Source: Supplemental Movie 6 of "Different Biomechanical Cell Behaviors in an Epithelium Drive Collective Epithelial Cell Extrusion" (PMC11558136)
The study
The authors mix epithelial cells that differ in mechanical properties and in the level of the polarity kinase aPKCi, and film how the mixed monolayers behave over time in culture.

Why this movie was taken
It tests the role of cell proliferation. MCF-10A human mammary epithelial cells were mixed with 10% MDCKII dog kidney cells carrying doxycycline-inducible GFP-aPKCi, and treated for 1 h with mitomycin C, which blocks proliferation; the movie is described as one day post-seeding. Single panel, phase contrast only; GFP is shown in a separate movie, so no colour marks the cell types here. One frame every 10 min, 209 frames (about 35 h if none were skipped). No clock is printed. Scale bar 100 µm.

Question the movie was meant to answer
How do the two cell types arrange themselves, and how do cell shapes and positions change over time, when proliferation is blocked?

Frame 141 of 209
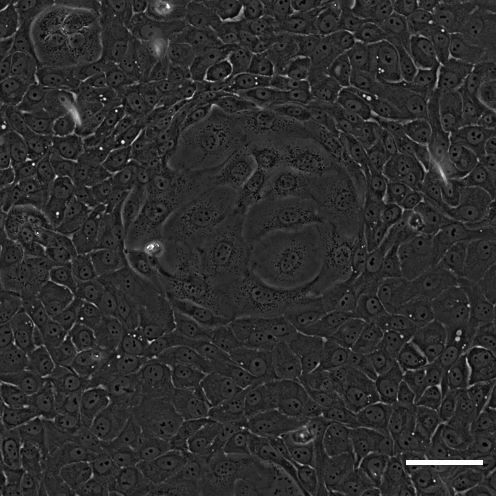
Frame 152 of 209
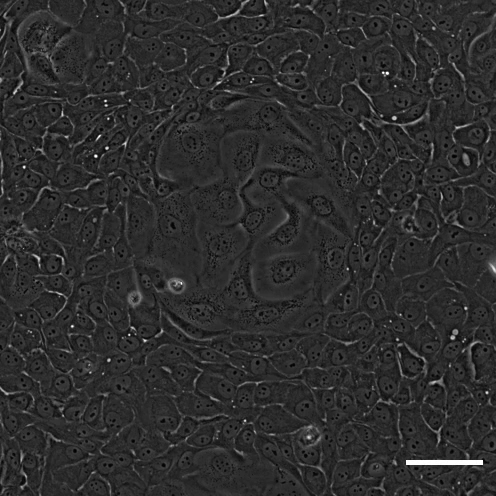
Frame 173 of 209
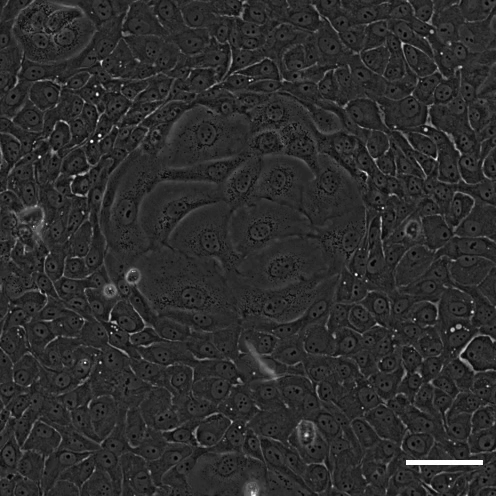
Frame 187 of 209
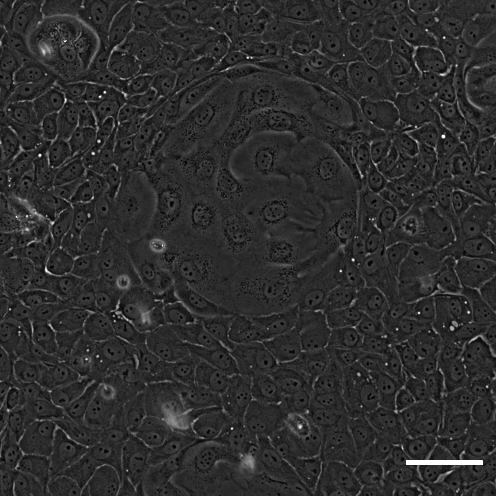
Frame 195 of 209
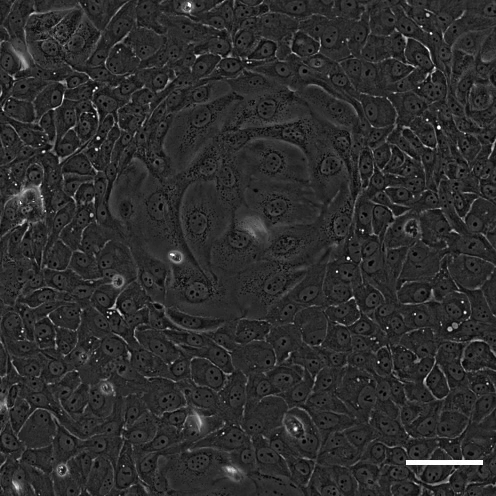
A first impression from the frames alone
Rim cell and inner neighbour trade area in a slow, possibly periodic push and retreat. The frames show the rim cell squeezed to a crescent near frames 131-141, opened to a lens or broad shape at about 143-155, a crescent again at 161-173, a lens at 185-191, a lobe at 195-199, and thin again at 204-209. The inner cell does the opposite: it advances when the rim cell is thin and retreats when it is broad. Crescent states recur about 33-38 frames apart, which is roughly 6 h at 10 min per frame. The outer border moves less than the inner contact, so the exchange is mostly between the two cells. Epithelial sheets, including MDCK under confinement, are known to show multi-hour velocity or contraction oscillations. A surrounding ring of another cell type could act as such a confinement; that link is inference, and only about two cycles are visible.

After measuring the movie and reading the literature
Edge cell narrows as its neighbours rock outward
In one island of kidney cells, one edge cell was narrowed and re-widened over roughly 4 to 6 hours while the cells just behind it moved outward and back together, so the change is not simply two cells trading area; the cause was not tested.

The cause of this movement is untested: there is one movie, one island, one flank and one pair of cells, in phase contrast, with no force or signalling marker. The tests needed (membrane segmentation in every frame, other islands, inhibitors) could not be run.

What is seen is real. The outermost MDCK cell narrows, widens, narrows and widens again, then partly narrows. The same two nuclei can be followed from about frame 128 to 209, and the GFP channel marks the rim cell. Rim width goes from 13-17 px to 29, to 7, to 42, to 22, hand-read, with some faint borders.

Area trading is supported in 3 of 4 intervals. At frame 169 the rim is about 1250 and the inner cell 7800 um2; at 188 they are 4360 and 3400. Between 139 and 150 both grew. Visible narrowing is 1.8- to 1.9-fold.

The first reader's pairwise picture is incomplete. The inner cell's nucleus moves with the contact (r = 0.97, 21 points), and the border follows at about half the amplitude (r = 0.83). The next nucleus also follows (r = 0.98), though on only 7 undetrended points. Flow near the edge is in phase, with some built-in smoothing, and loses coherence deeper in. So a short file of cells moves out and back. That a stiffer MCF-10A border squeezes the rim cell is inference.

A period is possible but weak. Left radial flow peaks at about 5 h, over about four uneven cycles, rather than a clear 6 h. All four left-sector noise tests are below 0.05 uncorrected, but only 1 of 4 after correction for eight sectors. Other sectors mostly fail or differ. MCF-10A boxes show autocorrelation dips of similar depth, although 5 of 7 move much less.

Untreated Movie 3 has back-and-forth paths inside its island, and 20 of 30 island traces have their first minimum at 9-15 frames. Its surrounding boxes can dip equally, one of four moves as much in the first window, and no noise test was run. It suggests, but does not prove, that mitomycin is not needed.

The source paper reports fluctuating cluster velocity and transitory rotation. Fig. S2A plots speed peaks roughly 6 h apart in another mitomycin cluster. I found no account of rim-cell narrowing in the passages read. The nearest paper I opened, on T84 colonies, measures radial and angular velocity without a second cell type; the likely closest, PMC6697349, could not be opened.

Verdict: a modest new case of a known kind, with shared motion well seen in one place and periodicity and mechanism open.

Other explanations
1. Pairwise tug-of-war between the two cells as main cause, about 20%. For: 3 of 4 intervals reciprocal, and leading edges face outward at 157-172 and inward at 182-191. Against: 1 of 4 intervals fails, and the inner nucleus and border move with the contact. The missing test is membrane-labelled segmentation of every frame.
2. Lamella overlap, so visible width is not true area: about 40% as a contributor. For: broad bright-edged lamellae and a second faint line in the rim at frame 199. Against: the rim nucleus narrows and shifts too. Phase contrast cannot decide.
3. Random persistent motion with no true period: about 45%. For: intervals 25-44 frames, only 1 of 4 left-sector tests survives correction, and control boxes have similar dips. Against: uncorrected left p 0.003-0.013. This rival does not remove the co-motion.
4. Different cells at the rim each time, or drift: under 5%.
5. Island rotation carrying shapes past: about 15% as a contributor. Tangential flow is of similar size, but the same nuclei return.
6. Rim cell changing its own spread area actively: cannot be separated here, about 25% as a contributor.

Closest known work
Nearest opened (passages only): PMC9943890, T84 colonies. Same: radial and angular velocity of cells at the rim and core of an epithelial cluster followed over hours. Differs: freely expanding colony, rotation emphasised, no second cell type; its introduction says mitomycin impairs rotation and its switches in other work. Left as new: compression and recovery of one identified rim cell against a living border.
PMC6697349 (Peyret 2019, 'Sustained oscillations of epithelial cell sheets'): probably closest, but opening failed; known only by title and general knowledge, so not a test.
PMC10499792 (abstract only): cells in circular confinement synchronised by actin waves; concerns collective speed, not rim compression.
PMC8784505 (abstract only): cryptic lamellipodia in MDCK, relevant to overlap.
PMC11558136 (source; passages and figures): fluctuating cluster velocity.

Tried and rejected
Rim identity swap: rejected by viewing frames. Drift or splices: no frame-difference jump; 5 of 7 MCF-10A boxes move far less. Strict two-cell anti-phase: fails in 1 of 4 intervals. A single island clock: most other sectors fail in the 80-208 window (2 of 7 swing, 0 of 7 band). Travelling wave: zero lag near the edge, peak r of about 0.45 deeper, not claimed. Flow tracer from frame 132 drifted off the inner nucleus in y, so positions were hand-read. First flow run returned nothing, replaced. My first draft said 'several-fold' compression; the polygons give 1.8-1.9-fold, corrected. Not run: surrogate test on Movie 3, blinded re-reading, other islands in this field, Movies 8 and 12.

